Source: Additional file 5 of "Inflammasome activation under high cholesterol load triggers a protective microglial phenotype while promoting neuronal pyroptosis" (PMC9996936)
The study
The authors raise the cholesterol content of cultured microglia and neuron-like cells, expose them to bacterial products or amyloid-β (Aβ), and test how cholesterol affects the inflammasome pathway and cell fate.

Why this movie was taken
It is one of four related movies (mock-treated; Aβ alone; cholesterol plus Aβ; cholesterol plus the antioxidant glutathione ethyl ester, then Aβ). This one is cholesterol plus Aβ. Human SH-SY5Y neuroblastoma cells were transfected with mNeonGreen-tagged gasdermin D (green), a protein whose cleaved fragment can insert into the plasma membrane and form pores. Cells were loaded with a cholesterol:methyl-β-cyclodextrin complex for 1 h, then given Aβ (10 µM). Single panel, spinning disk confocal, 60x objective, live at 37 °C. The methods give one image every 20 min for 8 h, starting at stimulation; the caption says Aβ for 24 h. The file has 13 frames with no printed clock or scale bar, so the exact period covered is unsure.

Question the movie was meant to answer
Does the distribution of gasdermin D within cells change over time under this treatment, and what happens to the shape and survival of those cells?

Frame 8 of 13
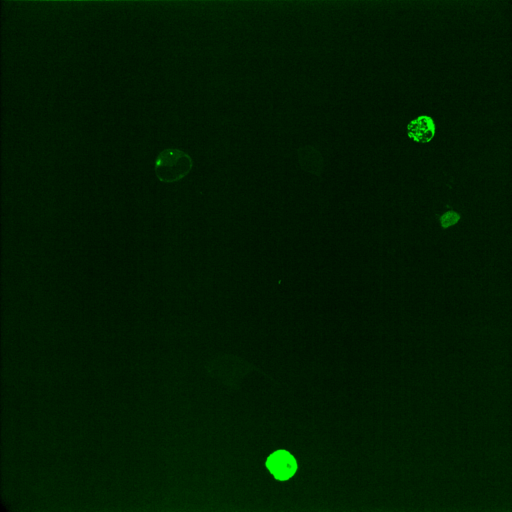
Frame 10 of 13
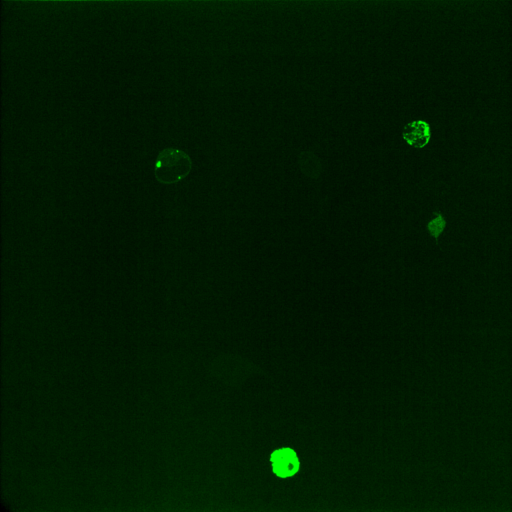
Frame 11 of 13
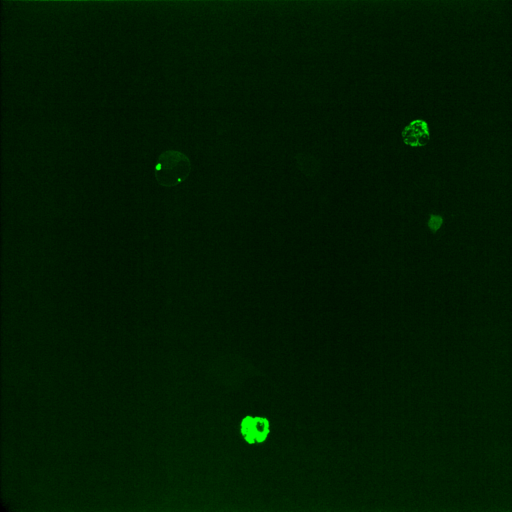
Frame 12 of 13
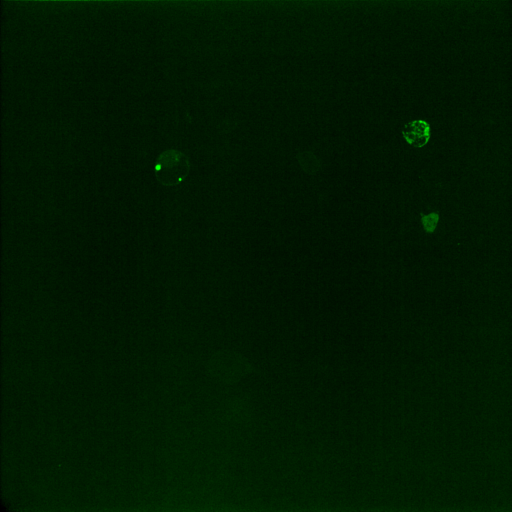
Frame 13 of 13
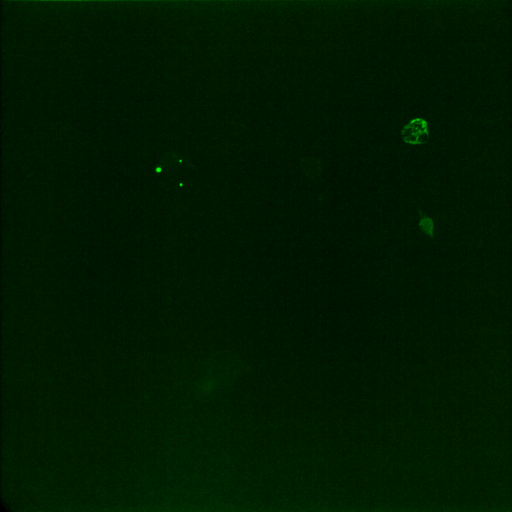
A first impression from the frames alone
Diffuse gasdermin D is lost in one interval while three compact foci stay behind. Frames: after a slow decline, the cap and rim nearly disappear between frames 12 and 13. The side clump and lower-rim dot stay sharp and almost unmoved, and a third dot is sharp near the cap. The weak expressers do not lose signal in the same step, which argues against a field-wide focus or illumination change. Knowledge: lytic or strongly permeabilised cells release soluble protein and keep insoluble or enclosed protein. Inference: the cell holds two gasdermin D pools, one soluble and releasable, one aggregated, vesicular or membrane-anchored. The loss shows no visible ballooning beforehand, so membrane failure may occur without the classic swollen stage, or that stage may be shorter than one frame interval.

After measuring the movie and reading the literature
Dying cell empties but keeps three bright specks
In one of six tracked cells in this movie, most of the evenly spread gasdermin D signal vanished within one frame interval (20 minutes by the paper's clock) while three small bright clumps stayed; leakage from a dying cell is the likely but untested cause.

What could not be tested comes first. There is no permeability dye, inert soluble marker, z-stack or stain for the foci, so membrane failure and the nature of the foci are inferences from one cell.

The event itself is visible. In 1 of 6 tracked cells, a round cell with a granular cap, bright rim, dark interior and a few foci loses 71% of its diffuse signal between frames 12 and 13, against about 2-15% per interval from frame 4. A fixed disc that needs no outline gives 63%. A faint cap remains. Three foci persist. The two larger lose about 20%, and all three become more compact, which argues against defocus. Two of two weak neighbours hold steady once movement is allowed for, and the field median is unchanged. A bright cell that left the plane after frame 11 left only a blur.

Some measurements go the other way. The foci shift by 2.5-5 px. The right-hand cell falls 46% in the same step, though its outline shrinks and it had similar drops before; the granular cell falls 15%. A collapsed or tilted corpse could therefore exaggerate the loss.

The most likely reading is late leakage from a dying cell: soluble gasdermin D leaves, and clumped, enclosed or bound protein stays. This matches macrophages in which soluble fluorescent proteins vanish minutes after dye entry (PMC5682879) and organelles remain (PMC10611922). The foci may be gasdermin assemblies, vesicles or tag aggregates; mNeonGreen aggregates in worm neurons.

Failure without swelling is not established. The section kept a steady diameter from frame 4 to 12, but macrophage swelling starts about 13 min before rupture, less than one interval. The paper's text says the cell swelled; this section does not show it.

None of the three other movies gives a clear repeat, and none has the same treatment. In the glutathione-ester movie, a dim cell ends with a few foci and a bright neighbour disappears leaving fragments, so partly similar changes may not be specific to cholesterol plus amyloid.

The paper prints this cell in Fig. 6d row 3, up to the final three-dot frame, and calls the period the lead-up to loss of membrane integrity. It does not describe or measure the split between lost and retained protein. This is one sound example of largely known behaviour, and of low interest unless the foci are identified.

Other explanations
1) Focus change, cell lifting, or a collapsed/tilted corpse leaving the plane (about 0.16). For: foci and remnant shift, remnant cap changes shape, the right-hand cell also shrinks and dims in that step. Against: foci become more compact, 2 of 2 weak cells hold, interior haze goes too; the bright lower cell that left the plane after frame 11 left only a broad blur. No z-stack, so not excluded.
2) Illumination or bleaching (under 0.02). For: granular cell -15%, foci about -20%. Against: field median steady, weak cells flat in this step. Bleaching may contribute to the slow earlier fall.
3) Recruitment into foci in the last step (under 0.03): the two larger foci lose signal (saturation limits the clump). Some recruitment in frames 8-11 is possible.
4) Quenching or acidification without leakage (about 0.03): not tested.
5) Foci identity, separate from leakage: overexpressed mNeonGreen forms solid aggregates in worm neurons (PMC10884832), so the foci need not be gasdermin assemblies.

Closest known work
Nearest: PMC5682879 (DiPeso 2017, opened): abrupt loss of cytosolic GFP/tdTomato 4-5 min after dye entry in single pyroptotic macrophages. Same: sudden loss of soluble fluorescence. Differs: inert proteins, dye included, 75-s stills in one figure, no gasdermin foci.
PMC10611922 (Hempel 2023, opened): soluble proteins exit, organelle markers stay. Same retained-versus-released logic; no GSDMD foci in the passages read.
PMC6294780 (de Vasconcelos 2018, opened): swelling up to 50% from about 13 min before rupture; explains why these frames could miss it.
PMC10884832 (opened): overexpressed mNeonGreen forms solid foci.
PMC9996936 (source, opened): prints this cell, claims puncta and death.
Left as new: only that in 1 cell the tagged gasdermin D foci outlast the diffuse pool.

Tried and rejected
Fixed discs on weak cells (a check misplaced; a check false 29% drop) replaced by a moving disc with local plane background. Misplaced bright-cell boxes in a check replaced in a check. Threshold foci sums in a check are not used because early ones include cap and rim. Lower weak-cell segmentation failed in a check (area fell to nothing) and was not used. Repeats sought in three other movies: no clean match. A shared loss in weak cells was rejected. The original live GSDMD imaging paper was searched for and not found as open text, so closer prior work may exist.

